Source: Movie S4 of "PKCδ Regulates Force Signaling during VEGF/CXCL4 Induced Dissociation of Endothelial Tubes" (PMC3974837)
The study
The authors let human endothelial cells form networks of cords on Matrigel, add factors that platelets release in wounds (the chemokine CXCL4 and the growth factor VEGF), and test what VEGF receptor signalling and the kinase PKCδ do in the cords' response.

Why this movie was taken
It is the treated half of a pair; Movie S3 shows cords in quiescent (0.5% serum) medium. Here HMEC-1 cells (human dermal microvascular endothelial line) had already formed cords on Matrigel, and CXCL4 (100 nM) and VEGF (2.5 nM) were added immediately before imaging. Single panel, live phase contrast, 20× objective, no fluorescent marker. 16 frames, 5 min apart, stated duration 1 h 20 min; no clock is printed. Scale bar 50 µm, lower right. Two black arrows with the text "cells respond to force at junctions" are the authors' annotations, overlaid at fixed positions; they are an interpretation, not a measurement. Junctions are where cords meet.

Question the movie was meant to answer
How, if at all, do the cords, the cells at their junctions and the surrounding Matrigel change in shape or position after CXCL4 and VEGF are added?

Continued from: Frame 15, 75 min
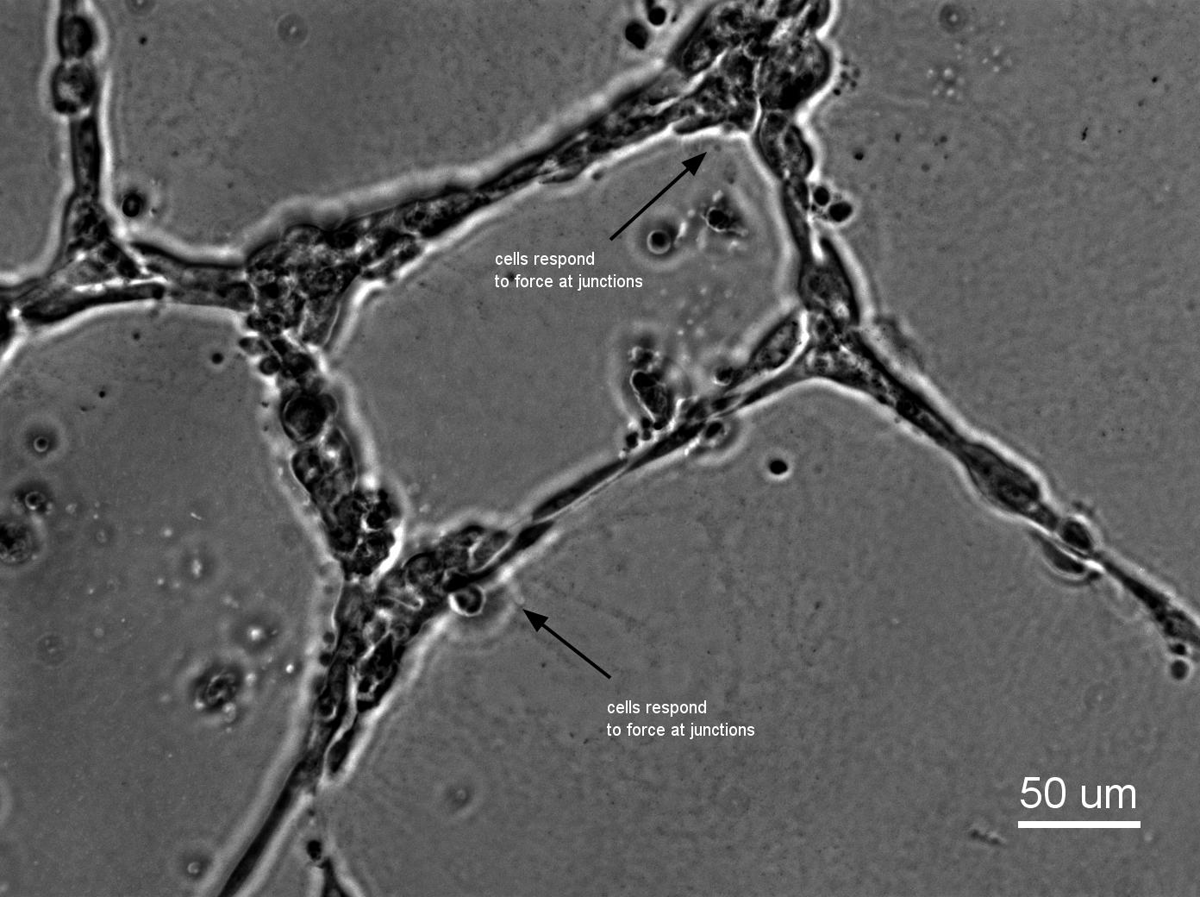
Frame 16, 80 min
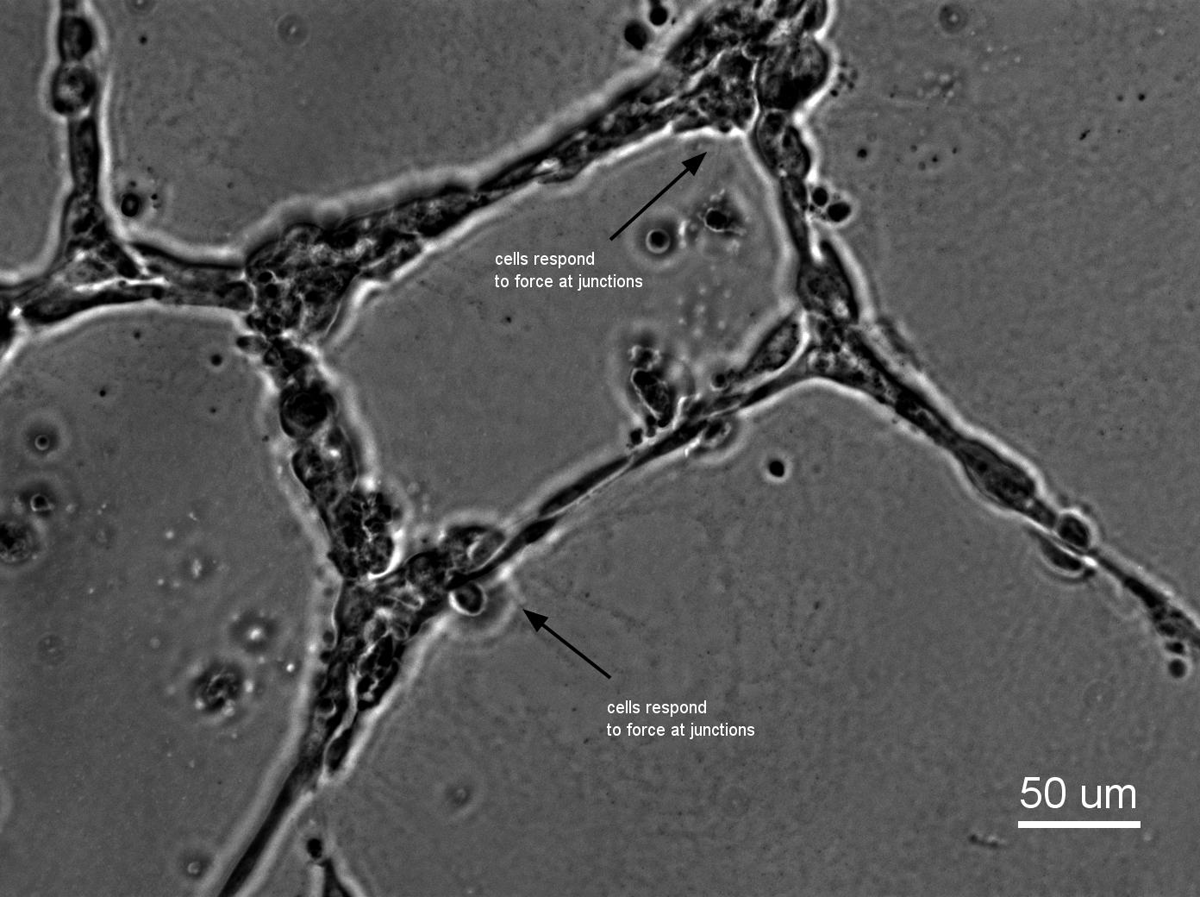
The main loop ends the movie closed, with its cells moving little in these last minutes rather than pulling another cord apart. Over these 5 minutes, the left cord's base cluster becomes slightly more compact, its separate bumps drawing into one rounded mass, while its cleft and narrow link persist. Contraction is probably still gathering these cells, but enough cell–cell contact remains to hold them.

The sphere at the lower marked junction stays rounded and attached, neither respreading nor leaving, so contraction and early death both remain possible. The outer right cord's swollen cell moves only about 2 µm toward its junction, while nearby gel moves about 1 µm, consistent with slowed shortening. Slower movement could mean that pull and gel resistance are nearly balanced, or simply that contraction has weakened.

Over 80 minutes, the cells have shortened, thinned and segmented parts of the network, reshaped its junctions and drawn gel inward, most of it in the first half hour. The side strand below the lower junction and the outer strand of the right cord have both parted and not rejoined. Uneven actomyosin pulling on cells and soft gel would explain this, but shape alone cannot show force, PKCδ activity or dependence on CXCL4 and VEGF.

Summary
Endothelial cords are tension-bearing cell chains. Actomyosin probably pulls through cell contacts and gel adhesions, so junctions reshape when forces become unequal. From the first minutes the cells drew the Matrigel inward: gel below the lower marked junction moved about 20 µm toward it, and the right junction with nearby gel moved 10–19 µm toward the loop, mostly by 43 min. The left junction shifted only about 5 µm. The lower cord swung outward by about 30 µm. In the outer right cord, the swollen cell came about 26 µm closer to its junction (from 116 to 89 µm), most of it before 64 min. Some junction cells rounded and re-flattened (16–53 min), while one on the upper junction's outer flank stayed round. Later the left cord's base formed a cleft and compact cluster (59–80 min), and a cell rounded at the lower junction (75–80 min).

The main loop stayed closed, but two strands parted: the lower cord's side strand by 21 min, and the outer of two strands in the right cord by 53 min. Movement slowed late, which does not by itself establish force balance.

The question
The movie answers the descriptive part. After CXCL4 and VEGF, cords bend, shorten, thin and become beaded (0, 43, 80 min), junction cells bunch, round and partly separate (43, 64, 80 min), and the gel converges on the network from several sides, which uniform drift cannot explain. The arrows' claim that cells respond to force is plausible but not measured.

Cause is less clear. In the untreated field of Movie S3, cords also bead, junction cells round, gel moves inward, and a chain of cells draws back nearly 50 µm along a thin tether. These behaviours therefore do not need the added factors. The treated gel contracted more: about 3–4% along each axis against about 1.5% untreated, with most of the difference in the first 30 min. That fits a faster, stronger pull, but it is one field each, with different cord layouts and no pre-addition period. Replicates are needed. Neither movie shows VEGF receptor signalling or PKCδ directly.

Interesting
1. The left cord changes from a fairly smooth strand to rounded cells joined at narrow waists (0, 43, 80 min). Cortical tension may be outcompeting adhesion. I am confident of the beading, less of its cause, and untreated cords bead too. Test with blebbistatin, plus live actin and VE-cadherin imaging.

2. Narrow links are where the cords fail. The side strand opens a gap of about 10 µm by 21 min and about 25 µm by 32 min, and the right cord's outer strand parts between 43 and 53 min. In other Matrigel networks, long narrow clusters also break and retract (PMC6834294). This may be failure of cell–cell contact under tension, or cells withdrawing. I am fairly confident of both gaps, though a fine tether could be missed. Test with membrane and junction labels and laser cuts.

3. Dotted lines appear in the gel outside the lower junction and lower cord, clear from 43 min, while gel there is drawn toward the cells. The matrix may be aligning along the pull. I am confident of the gel movement, moderately of the alignment, because gel grain also sharpens generally in both movies. Test with embedded beads, labelled laminin and myosin inhibition.

